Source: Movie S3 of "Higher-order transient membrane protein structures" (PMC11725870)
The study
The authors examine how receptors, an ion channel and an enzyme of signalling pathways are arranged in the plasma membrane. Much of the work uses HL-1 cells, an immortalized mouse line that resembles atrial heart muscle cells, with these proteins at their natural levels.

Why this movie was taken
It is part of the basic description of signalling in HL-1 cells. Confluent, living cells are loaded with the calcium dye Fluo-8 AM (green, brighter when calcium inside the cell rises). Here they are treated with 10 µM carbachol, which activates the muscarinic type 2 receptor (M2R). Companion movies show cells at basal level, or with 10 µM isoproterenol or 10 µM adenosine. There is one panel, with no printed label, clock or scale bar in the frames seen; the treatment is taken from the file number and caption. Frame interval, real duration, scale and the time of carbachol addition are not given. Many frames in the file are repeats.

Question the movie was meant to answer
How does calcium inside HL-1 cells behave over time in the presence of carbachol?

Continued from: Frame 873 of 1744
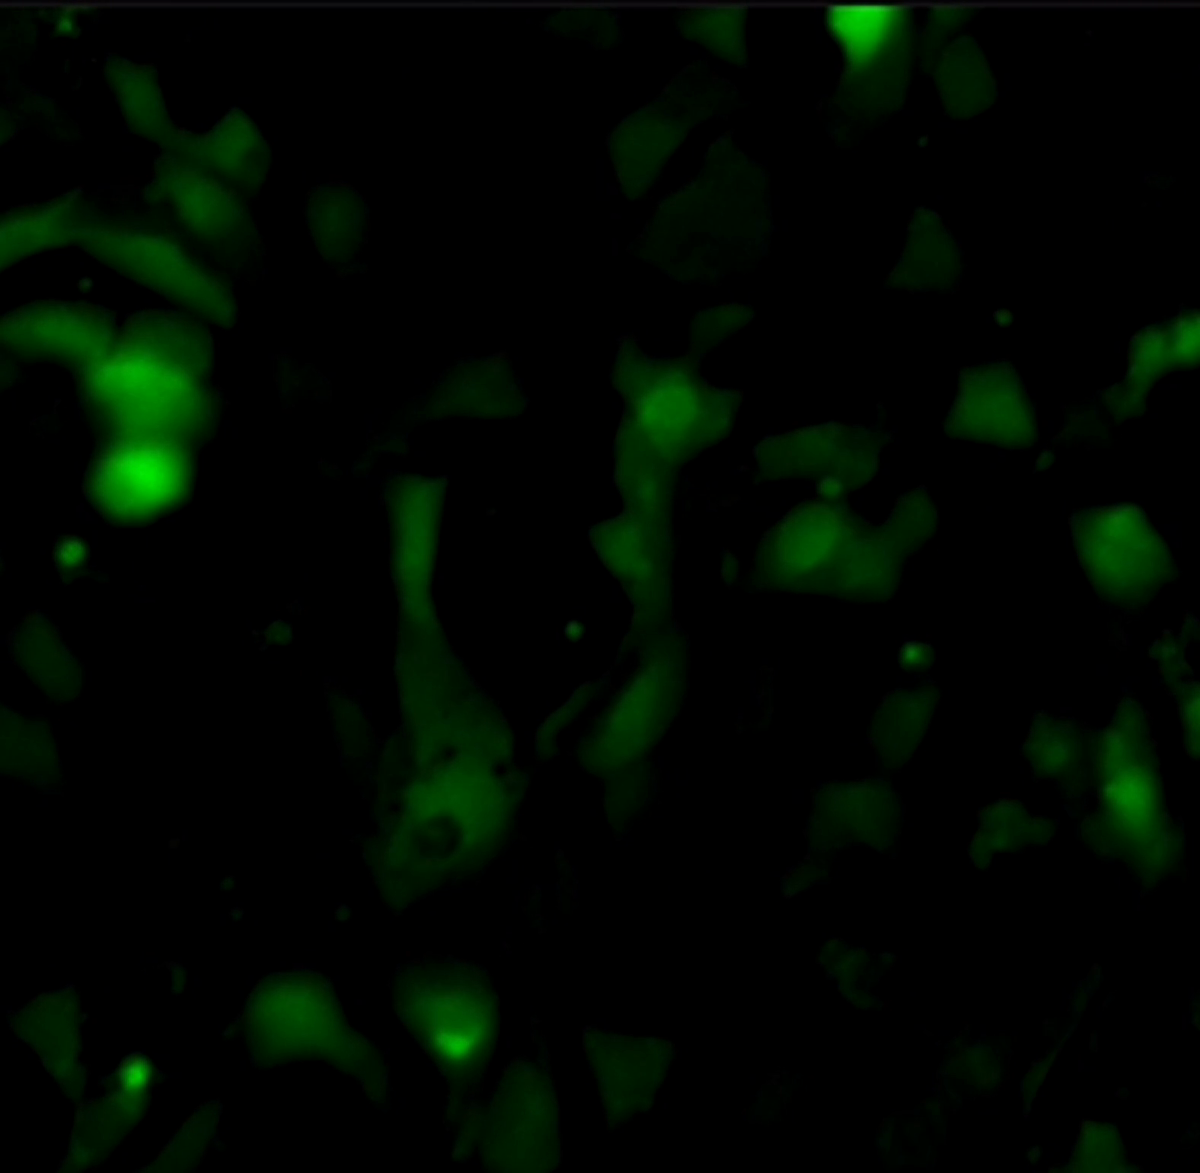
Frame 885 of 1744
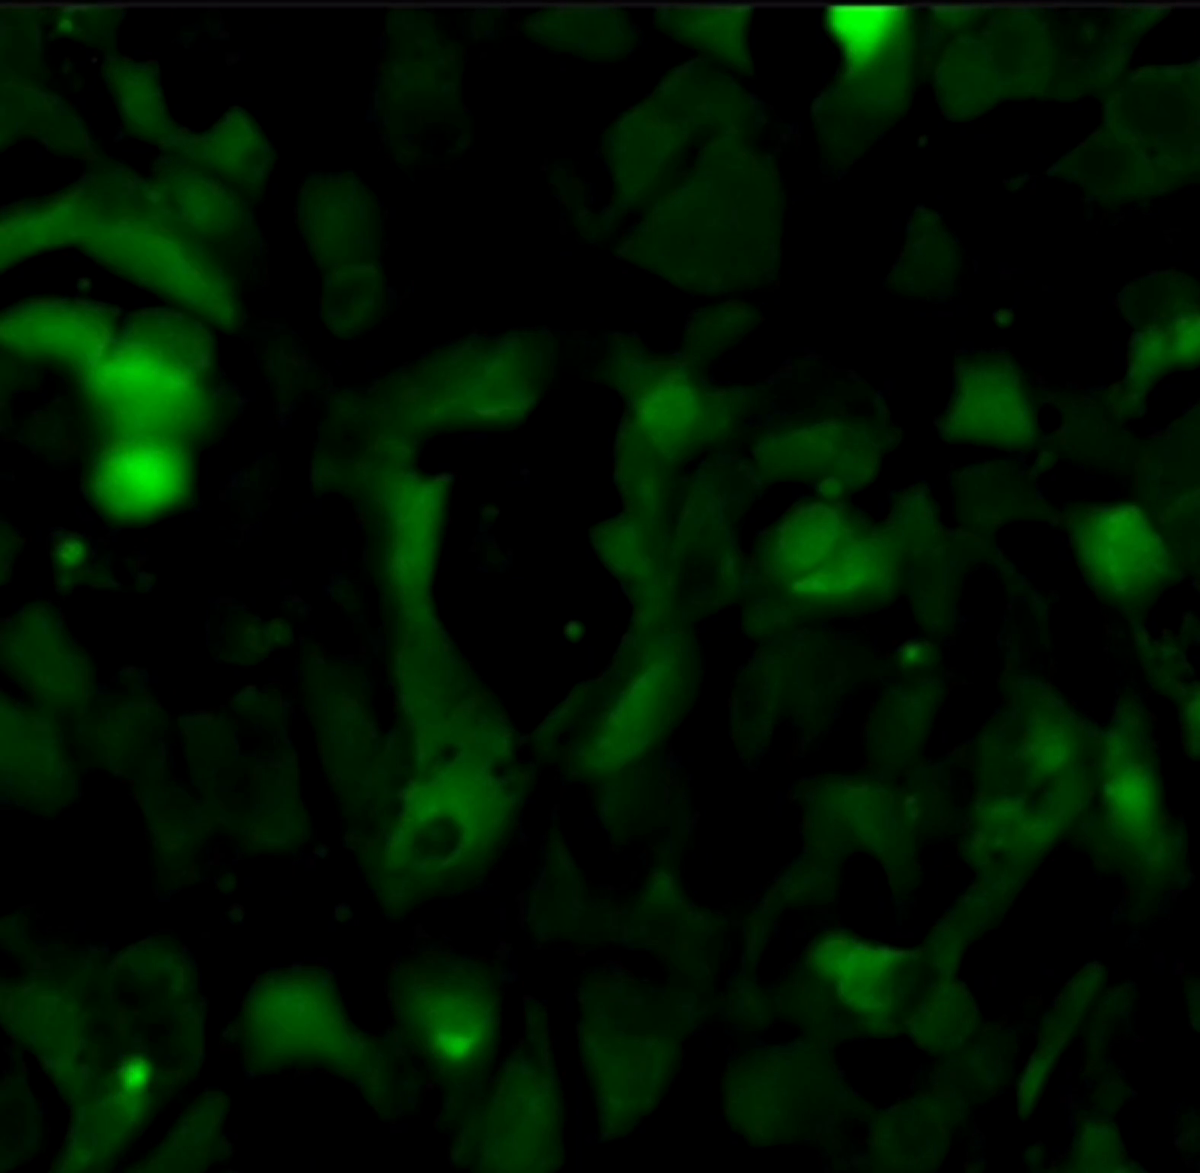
HL-1 cells now join in a shared calcium rise that sweeps the layer. Cells on the right of the central column, especially toward the lower right, gain Fluo-8 signal first; the cells on the left of the column follow about three frames later and the farthest left last, with one near the upper edge still emerging. Average signal about doubles and the visible cell area grows from a quarter to half of the field, revealing adjoining cells in formerly dark areas and supporting the idea that they held low-calcium cells. The brightest rounded cells rise only modestly.

The front crosses the whole layer in under ten frames, whereas the spread between the arched and branched cells took about 30 for a single cell's length. That strongly favours an action potential conducted through gap junctions, opening L-type channels and triggering ryanodine-receptor release in each cell, over spread of IP3 or released ATP. The untreated culture shows similar sweeping rises, so a front of added carbachol is not needed to explain this one.

In flat cells the cytoplasm lights up around dark oval holes that then begin to fill. These are probably nuclei, reached late because calcium enters through nuclear pores, as in ventricular myocytes (PMC6373492). If carbachol was already acting, M2R has not abolished coordinated responses.

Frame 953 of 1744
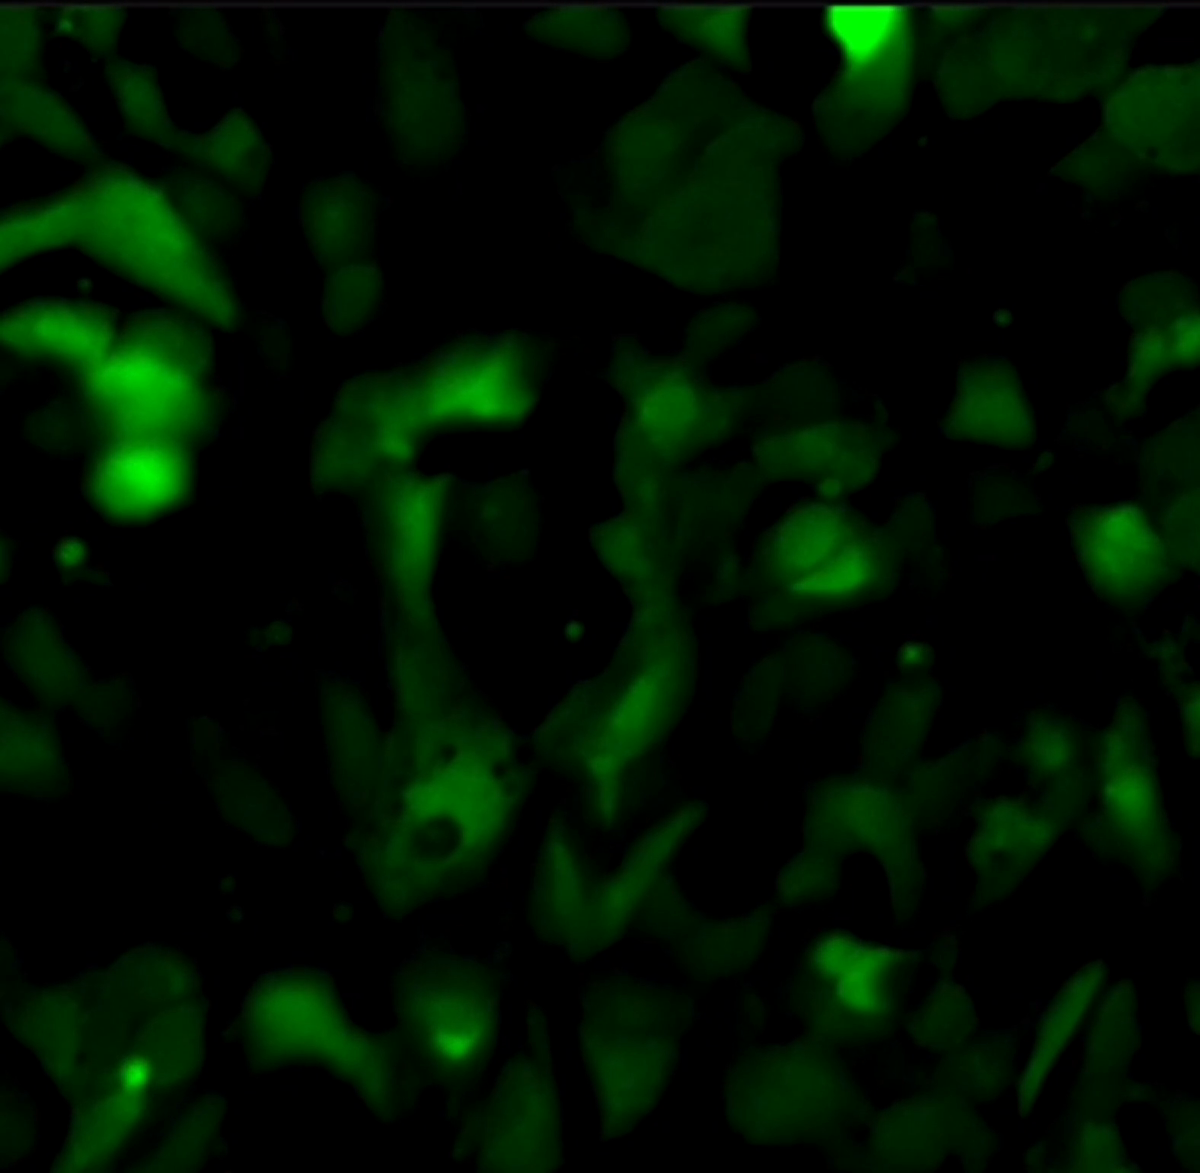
HL-1 cells hold the shared calcium rise at a broad plateau: average Fluo-8 signal climbs a little further, peaks about 30 frames after the sweep, and still ends slightly above where this interval began. Thin and thick parts of the layer now diverge. Faint flat cells left of the broad mottled cell and the long process on the lower right lose much of their signal, probably as SERCA and the sodium-calcium exchanger clear calcium. In the flat cells the oval holes, probably nuclei, fill within about 20 frames and at least one stays lit as an isolated oval after its cytoplasm has gone dark. Slower decay in the nucleus than in the cytoplasm is known from ventricular myocytes (PMC6373492).

Other cells go on rising: the arm of cells above the elongated cell more than doubles in brightness, two slender cells forming a V below the column's foot sharpen as signal around them fades, and a very bright cell near the upper edge reaches the display ceiling. Such late gains after a common trigger suggest further release or entry in those cells, and do not argue against a conducted action potential having begun the rise. A small triangular cell at the upper right fades. M2R activation, if under way, has not stopped the excited cells from holding calcium high.

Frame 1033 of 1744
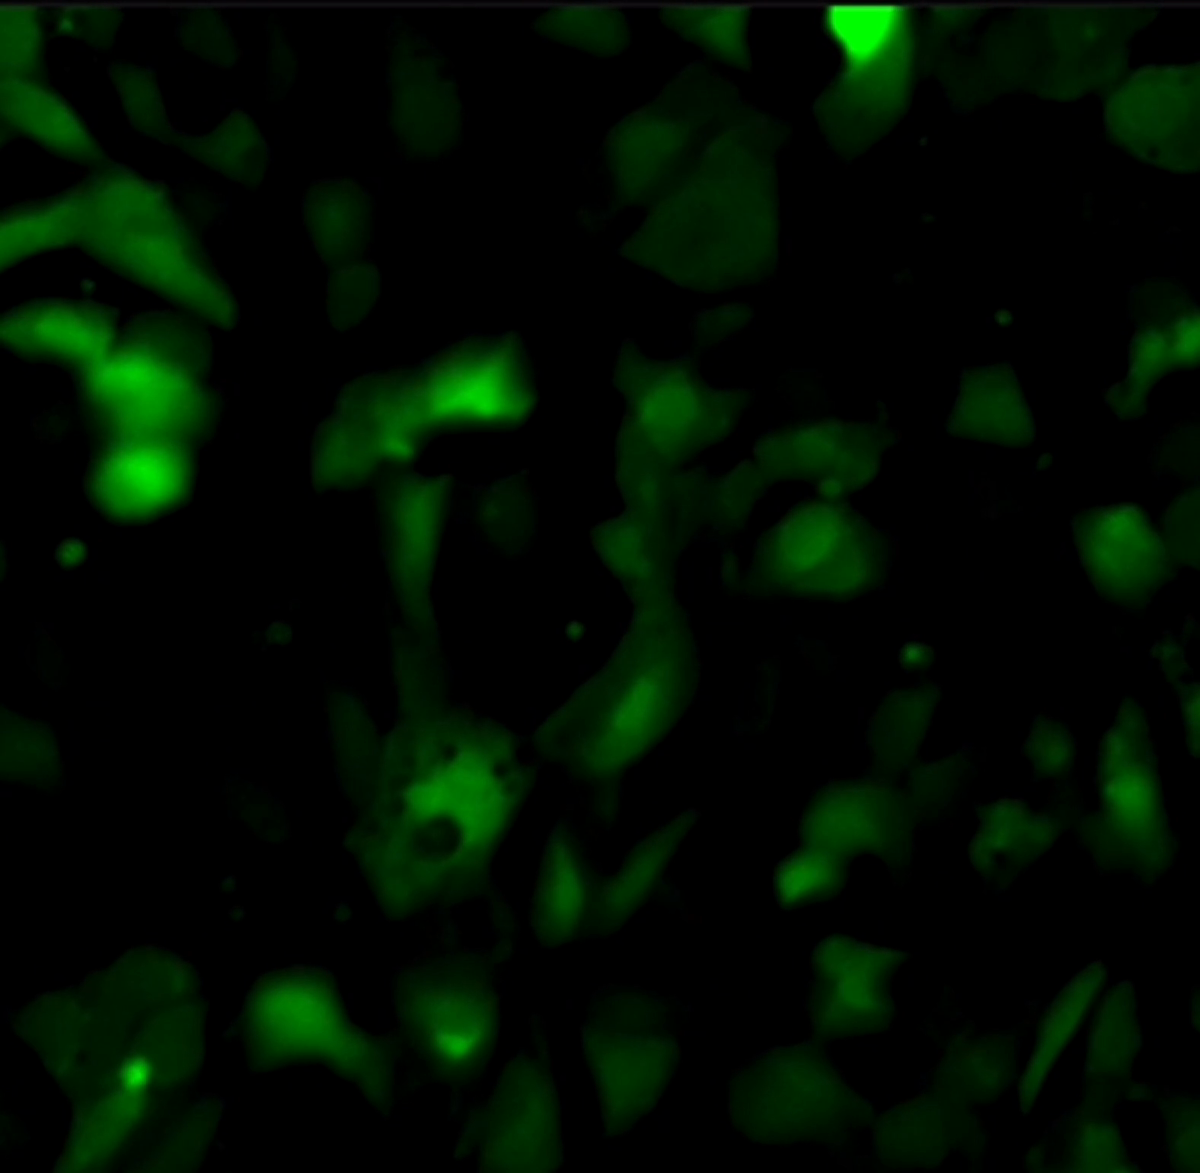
HL-1 cells are mostly recovering from the shared calcium rise, each at its own pace, and average Fluo-8 signal falls by about a fifth. It drains gradually from the faint cells between the column and the arch-shaped cell, from the short process at the column's foot, and from flat cells elsewhere. These cells sink back into the dark areas while the bright rounded pair and the column's top lose less than a tenth, so calcium clearance, probably by SERCA and the sodium-calcium exchanger, explains this better than uniform bleaching.

Other cells are again out of phase. A small cell at the foot of the arch-shaped cell starts dim, brightens from about midway and is still rising at the end, and the arch beside it begins to follow about 30 frames later. One slender cell of the V gains signal as its partner dims. The bright crescent against the rounded cell right of the column fades, as does the compact lobed cell below.

The arch following its small neighbour could mean that calcium or IP3 passes between them, or simply that both release late. Otherwise such rises stay confined to single cells. No second shared rise follows, although the untreated companion culture would have begun another after about 120 frames.

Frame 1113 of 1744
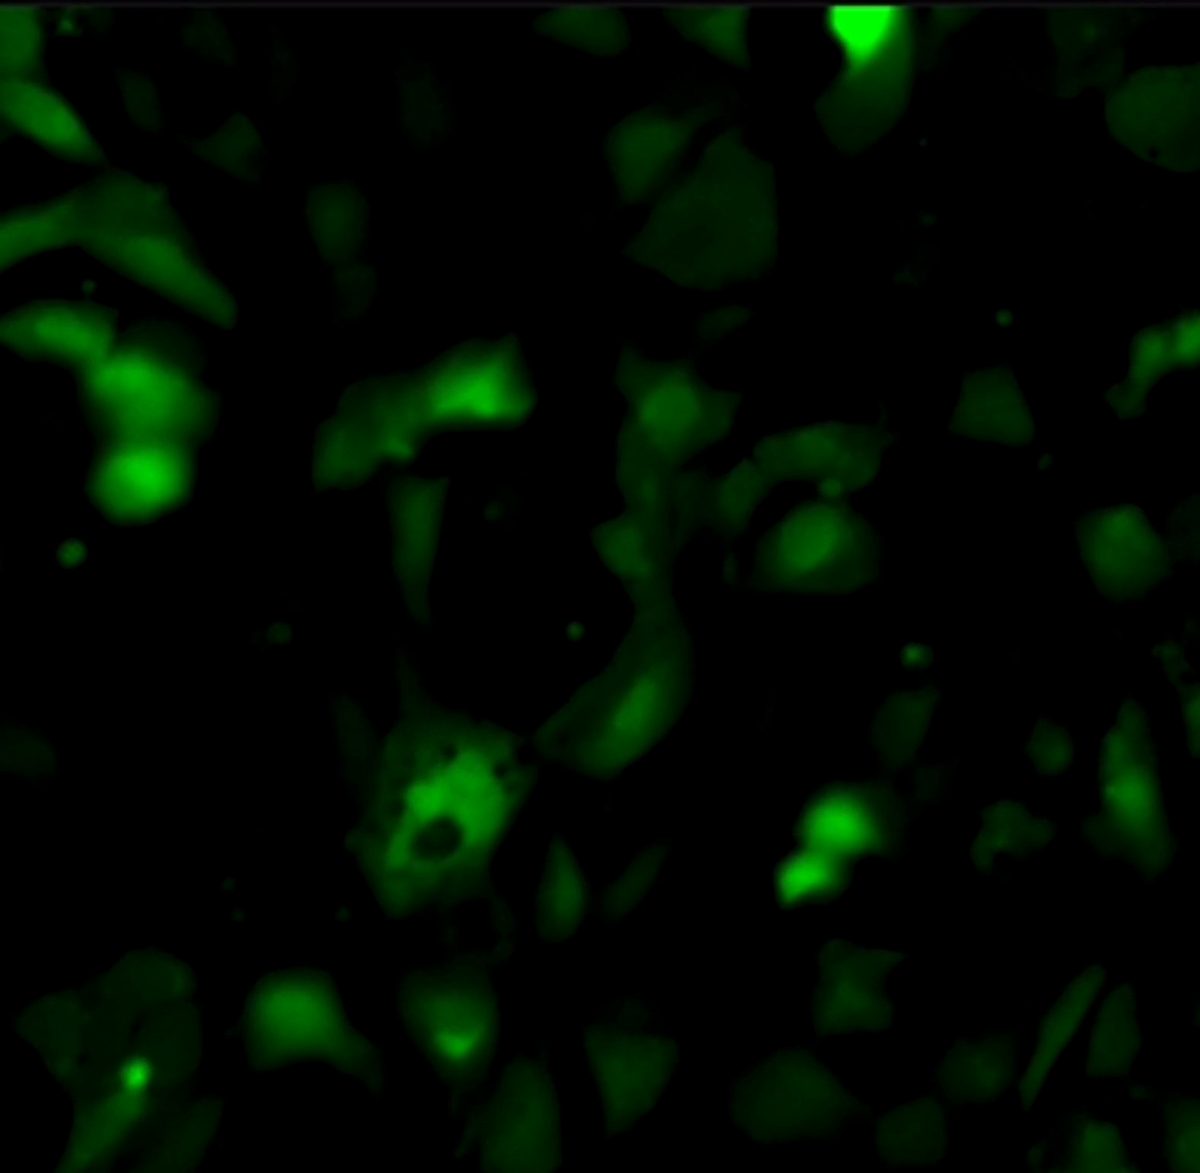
Most HL-1 cells continue clearing calcium after the shared rise, while one two-lobed pair of compact bodies, the arch and the small cell at its foot, carries its late rise much further. The lower body leads and is levelling off at the end, and the upper one, which started later, is still climbing as the faint flank beside it fades. This probably reflects store release or calcium entry limited to the pair, perhaps passed through a junction from the lower to the upper body. Cell rounding could also contribute by thickening the bodies and drawing in that faint flank.

Elsewhere, the elongated cell above the broad mottled one fades from its far end, leaving only a stub, and the tapered cell above it dims more modestly. Both slender V cells, the column's foot process and cells along the upper edge also decline gradually. The mottled cell brightens slightly, so bleaching alone does not explain these losses. The slow decay is compatible with pump and exchanger clearance. Half-recovery from the shared rise takes about 140 frames, against about 35 in the untreated companion culture, though the frame spacing may differ.

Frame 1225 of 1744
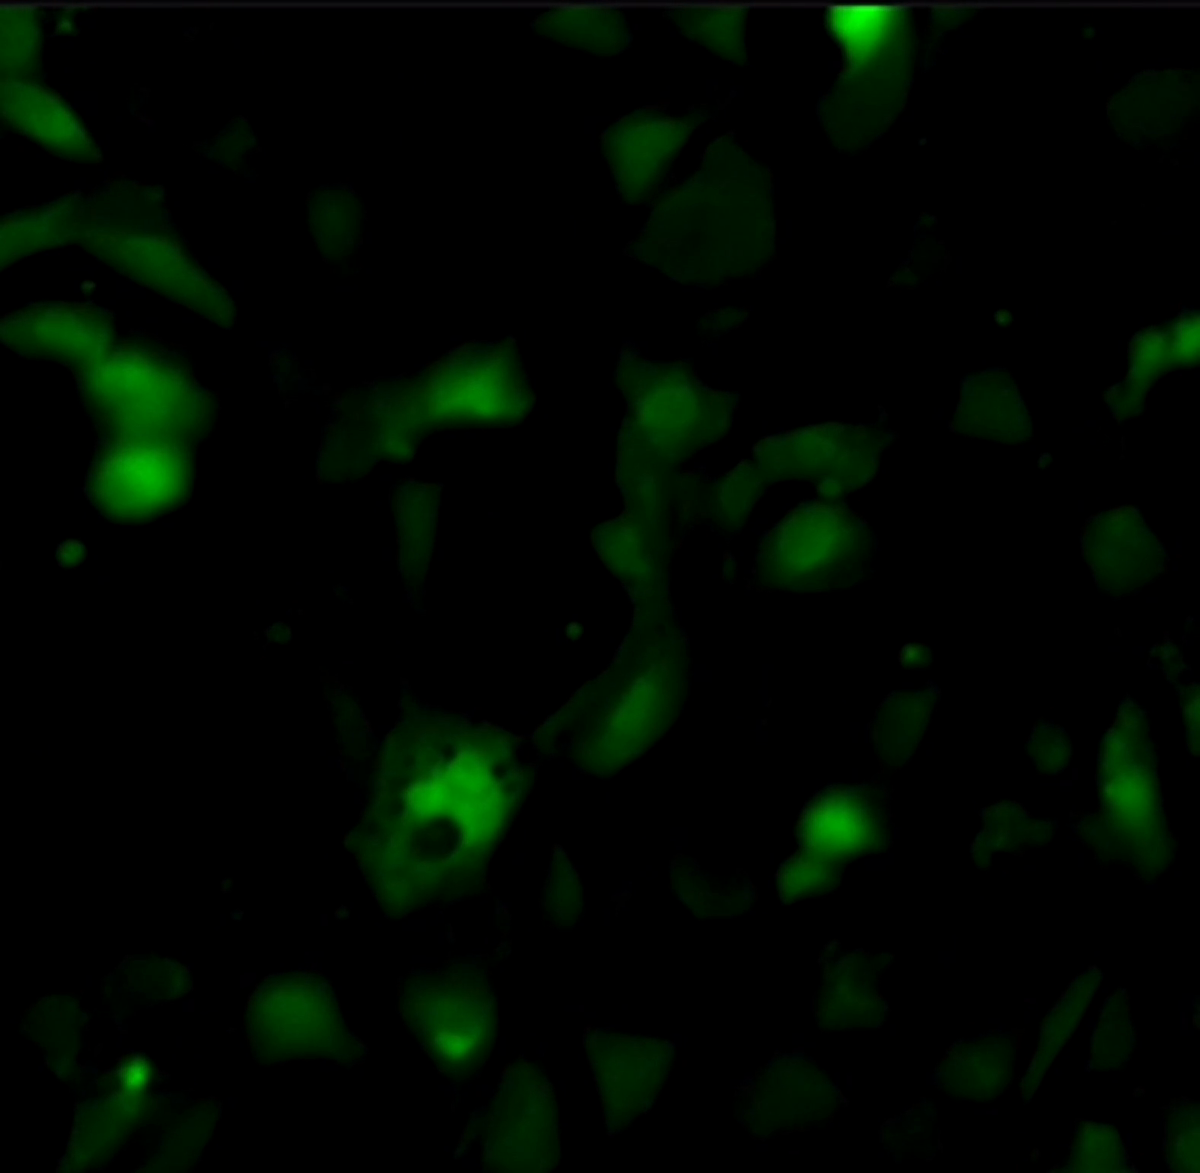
HL-1 cells continue to clear calcium, and the two-lobed pair now reverses its recent rise. Its lower body loses Fluo-8 signal first and much more strongly, while the upper one climbs for about 40 more frames and then dims by about a third. Because both keep their compact shape, a transient ending at different times and rates fits better than my earlier suggestion of rounding, and any junction between them is not equalizing calcium.

The arch-shaped group above the mottled cell fades mainly along its left limb while its other end stays brighter, the tapered cell below it keeps declining, and the right slender V cell disappears. Flat cells at the lower left and a broad cell at the upper right also sink toward darkness. Bleaching may add to this, but the mottled cell holds nearly steady.

New activity is sparse: a crescent-shaped cell between the slender V and the pair emerges late, probably through local release or entry. The layer has now gone about 345 frames without another shared rise, nearly three times the interval in the untreated companion culture. Slow recovery alone could explain some of this quiet, but M2R restraint of the trigger fits it well if the frame spacing matches.

